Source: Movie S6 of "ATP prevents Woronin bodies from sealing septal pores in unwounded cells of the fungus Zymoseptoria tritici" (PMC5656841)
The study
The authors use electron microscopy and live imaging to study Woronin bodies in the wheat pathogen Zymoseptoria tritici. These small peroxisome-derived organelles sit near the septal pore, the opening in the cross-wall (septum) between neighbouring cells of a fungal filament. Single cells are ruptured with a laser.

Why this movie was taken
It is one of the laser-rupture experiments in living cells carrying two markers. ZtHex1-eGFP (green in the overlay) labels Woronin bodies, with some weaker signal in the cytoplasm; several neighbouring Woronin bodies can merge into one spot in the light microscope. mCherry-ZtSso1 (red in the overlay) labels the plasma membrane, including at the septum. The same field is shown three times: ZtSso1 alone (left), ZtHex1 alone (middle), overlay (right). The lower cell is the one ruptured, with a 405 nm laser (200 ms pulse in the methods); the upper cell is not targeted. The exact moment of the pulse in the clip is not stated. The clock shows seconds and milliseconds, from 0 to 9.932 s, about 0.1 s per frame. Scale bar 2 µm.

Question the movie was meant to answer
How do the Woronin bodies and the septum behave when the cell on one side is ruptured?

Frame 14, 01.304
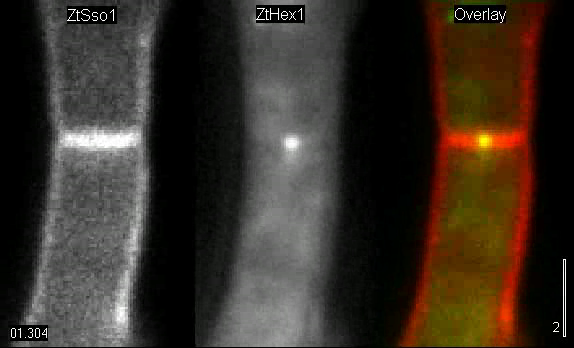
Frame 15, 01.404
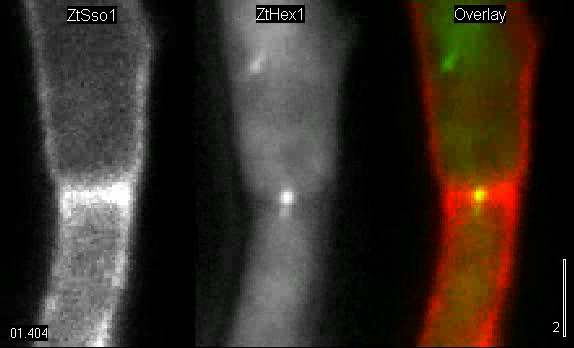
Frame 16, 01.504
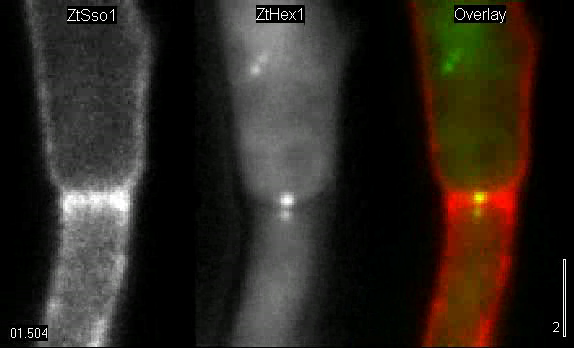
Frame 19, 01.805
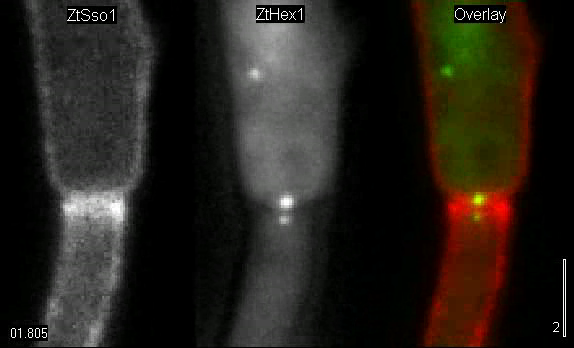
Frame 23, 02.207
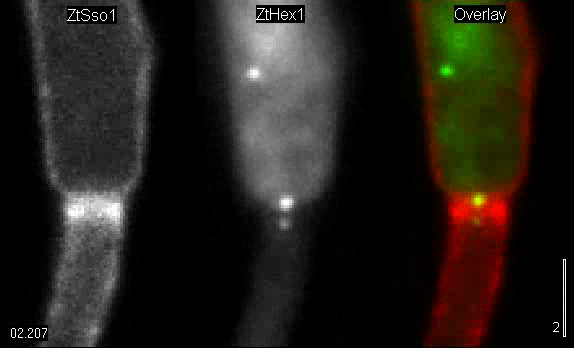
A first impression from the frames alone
The septum shrinks in diameter by about a third with the drained cell, although its other neighbour stays turgid. Seen: the ZtSso1 band is about 2 µm wide at rest and about 1.3 µm at the end, while the upper cell keeps its width just above and ends in a rounded shoulder. Inference: the cross-wall does not behave as a stiff strut. It is either stretched at rest and recoils, or it buckles. A disc of this starting size that kept its area would need to dome by roughly 0.7-0.8 µm, about the final thickness of the band, so buckling at constant area is possible. Contraction might also tighten the pore and help the Woronin body seal it.

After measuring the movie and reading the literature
Fungal cross-wall narrows when one neighbour is drained
In all six cells measured, the labelled cross-wall of a fungal filament became about a fifth to a third narrower when the cell on one side was burst, nearly in step with the collapsing side wall and without bulging into one large dome.

When one cell of a hypha bursts, its partition with the intact neighbour could act as a stiff strut, bow as a dome, or shrink with the collapsing wall. The tests that would settle the cause, a wall stain with 3D imaging, pore measurements and a Hex1-deficient strain, cannot be run on these movies. What can be tested is projected width and single-plane shape.

The septum narrowed in 6 of 6 ruptured pairs: one in S6 (-36%), three in S3 (-19, -31, -25%) and two in S9 (-28, -21%). The ruptured cell's wall narrowed by 29-42%, always by a larger fraction than the septum. Three intensity thresholds agree in every cell. In S6 most of the change takes under a second, then both structures creep. The S3 onsets differ, so a shared focus shift is unlikely. The upper cell is steady within 2% in four pairs but loses 5-6% in two, and it narrows locally at its rounded shoulder.

A constant-area dome would be 0.60-0.78 µm deep in the four cells calculated. Centroid sag after rupture was slightly negative in 6 of 6, whereas simulated domes 0.35 and 0.70 µm deep gave +0.17 and +0.27 µm. One upper face, S3 cell 3, sagged 0.17 µm, so a shallow bow remains possible there. Much of the visible rounding therefore lies in the intact cell's shoulder. The simulation is simple and the marker is membrane, so this disfavours one large dome but does not measure true area.

The best inference is that a turgor-stretched side wall recoils and carries a compliant septum inward. Recoil of a pre-stretched septum and compression with fine folds remain about equally likely. Thickening is clear in two cells, small in three and absent at the centre of S9 bottom, so it cannot decide. Elliptical flattening of the dead cell is also untested. Pore tightening is speculation.

The paper already shows the change in Fig 1e and its movies, but calls it septum bending; I found no width measurement in the passages read, Figs 1-3 or the supplementary text. The Fig S1 image could not be displayed. The nearest mechanics paper opened, PMC4618311, establishes wall strains up to about 30% in fission yeast and models a septum with a resting length above the observed one, which favours squeezing. What is left as new is the measured narrowing, its relation to wall recoil, and the lack of a large dome, in six cells of one species. Interest is moderate.

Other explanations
1) Compression with fine folds at unchanged true area: about 40%. For: bow-tie or thicker bands in S3 cells 2-3 and S6. Against: no thickening at the centre in S9 bottom. Below resolution, undecided. 2) Flattening of the drained cell into an ellipse, so only one diameter shortens: about 10%; needs z-stacks, not testable. 3) One large constant-area dome: under 10%. 4) Tilt or focus: about 4%. Tilt cannot shorten a disc's long axis; onsets are staggered among the S3 cells; upper-cell width changes by 0-6% against 19-36% at the septum. 5) Gain, saturation or bleaching: under 3%; three thresholds agree in 6 of 6. 6) Membrane, not wall, is labelled; detachment or gathering at the rim could distort thickness and curvature, and less likely width. 7) Pore tightening: untested; a 41 nm pore is not resolved.

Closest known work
PMC5656841 (source, opened): same cells; shows the narrowing in Fig 1e and movies, describes it only as bending. PMC4618311 (passages opened), the nearest mechanics paper: fission yeast wall has elastic strain up to about 30%, greater around the circumference; the flat septum becomes a near-hemispherical end and is modelled with a resting length about 20-30% above the observed length. Same: turgor-stretched wall and flat septum. Differs: there the septum expands after daughter separation; here a permanent hyphal septum narrows with a drained neighbour. Its long resting length argues for squeezing rather than recoil. PMC5745230 (passages opened): repeats 'septum bending'. PMC10023807 and PMC5519613 (abstracts only): wounding and plugging. Left as new: the measured septum narrowing, its ratio to wall recoil, and the absence of one large dome. Nine searches found no such measurement; open-access coverage only.

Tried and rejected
Rejected: single large dome (simulated positive control); threshold or gain artefact; shared focus shift. Not used as proof: band thickness, which is blur-limited, marks membrane and is unchanged in S9 bottom; and the eye-read septum thickness in Fig 1d against 1b (about 0.13 against 0.08 µm, one each, quartz-sand wounding). A check cropped off S3 cells 2-3, redone in a check. S3 cell 3's late rows were truncated in a check and come from a check. The first S9 scale reading failed; a check fixed it at 45 px/µm, while a check used 44, a 2% difference. My earlier count of eight searches was wrong; it is nine.

